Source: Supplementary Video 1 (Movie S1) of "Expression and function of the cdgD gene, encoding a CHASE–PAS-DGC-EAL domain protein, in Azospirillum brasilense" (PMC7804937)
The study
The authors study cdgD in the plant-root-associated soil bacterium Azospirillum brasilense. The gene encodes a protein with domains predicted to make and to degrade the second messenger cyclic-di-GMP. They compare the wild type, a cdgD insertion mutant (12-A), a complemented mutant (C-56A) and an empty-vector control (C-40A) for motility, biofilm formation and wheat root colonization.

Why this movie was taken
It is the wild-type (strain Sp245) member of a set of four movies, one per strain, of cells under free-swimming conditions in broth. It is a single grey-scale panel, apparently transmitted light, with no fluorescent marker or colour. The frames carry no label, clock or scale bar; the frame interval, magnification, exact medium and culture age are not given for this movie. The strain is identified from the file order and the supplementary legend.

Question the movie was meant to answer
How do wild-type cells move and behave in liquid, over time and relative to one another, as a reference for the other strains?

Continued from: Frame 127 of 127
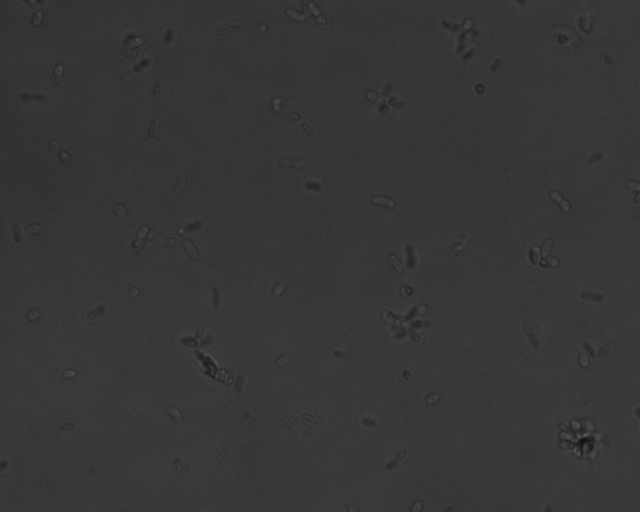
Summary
Wild-type *A. brasilense* Sp245 exists here as free rods, end-to-end pairs and small clusters. Flagella probably drive much of the movement, though they are not visible. One rod or pair runs along its axis at three to four cell lengths per frame (frames 16–20) while its neighbours barely move. The bent pair circles one fixed point clockwise without visible reversal (frames 1–97), as a cell tethered by its flagellum would. A rod touches it at frame 61; its orbit then doubles in radius around the same centre and slows from about 36° to 27° per frame. A second two-celled body meets it at frames 98–99, one body leaves, and the one that stays only rocks. The left cluster swims an anticlockwise loop at about 0.4 cell length per frame, retraces it (frames 64–79), then climbs and leaves by frame 98.

Cells in clusters often meet end-on. Some contacts fail: a cell leaves the loose group (frames 56–60), and the upper-left group slides off a stationary rod (frames 122–127). The central star and loose group persist throughout. Cells on the glass and both aggregate cores stay fixed, but most trackable out-of-focus cells drift slowly left, about 0.1 cell length per frame, so a weak current is likely. The frame interval is unknown.

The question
The movie answers the question partly. Wild-type cells in liquid mix straight swimming (frames 16–20), sustained turning (frames 1–97), cluster travel (frames 1–94), immobility and rocking (frames 46–56). Relative to one another, they approach, touch, pivot and separate, while several clusters persist. The left cluster moves faster than the drift and at times against it, and neighbours turn in opposite senses (frames 62–73), so flow alone does not explain the motion.

Without a time or length scale, speed and turn frequency cannot be given in real units, and many swimmers leave focus before they can be tracked. The movie is a qualitative reference only. It cannot show what CdgD or cyclic-di-GMP does, which requires the other three strains.

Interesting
1. Cells in stars and rosettes meet at their poles (loose group, frame 27; central star, frame 94), and the constricted pair, once loosened, pivots about one pole (frames 104–116). Adhesive material may be concentrated at one pole, perhaps with the flagellum. I am moderately sure of the polar contact and unsure of the cause. Flagellar and polysaccharide stains, with mutants lacking each, would test it.

2. Clusters turn and travel as units (left cluster, frames 1–94; loose group, frames 62–73), so clustered cells may keep working motors. I am moderately sure for the left cluster and less sure for the compact and hinged groups, which often move with the drift. Tracer beads would map the flow; paralysed-flagellum mutants should stop the motion.

3. The bent pair turns one way for 97 frames, although the polar flagellum of this species is known to rotate both ways (PMC8100600). Its fixed centre and the jump in orbit at frame 61 suggest a flagellar tether that other cells can pull on. I am fairly sure of the turning and the contacts, less sure of the tether, and unable to say which pair left at frame 100. Timed, fast imaging with labelled flagella would settle it.

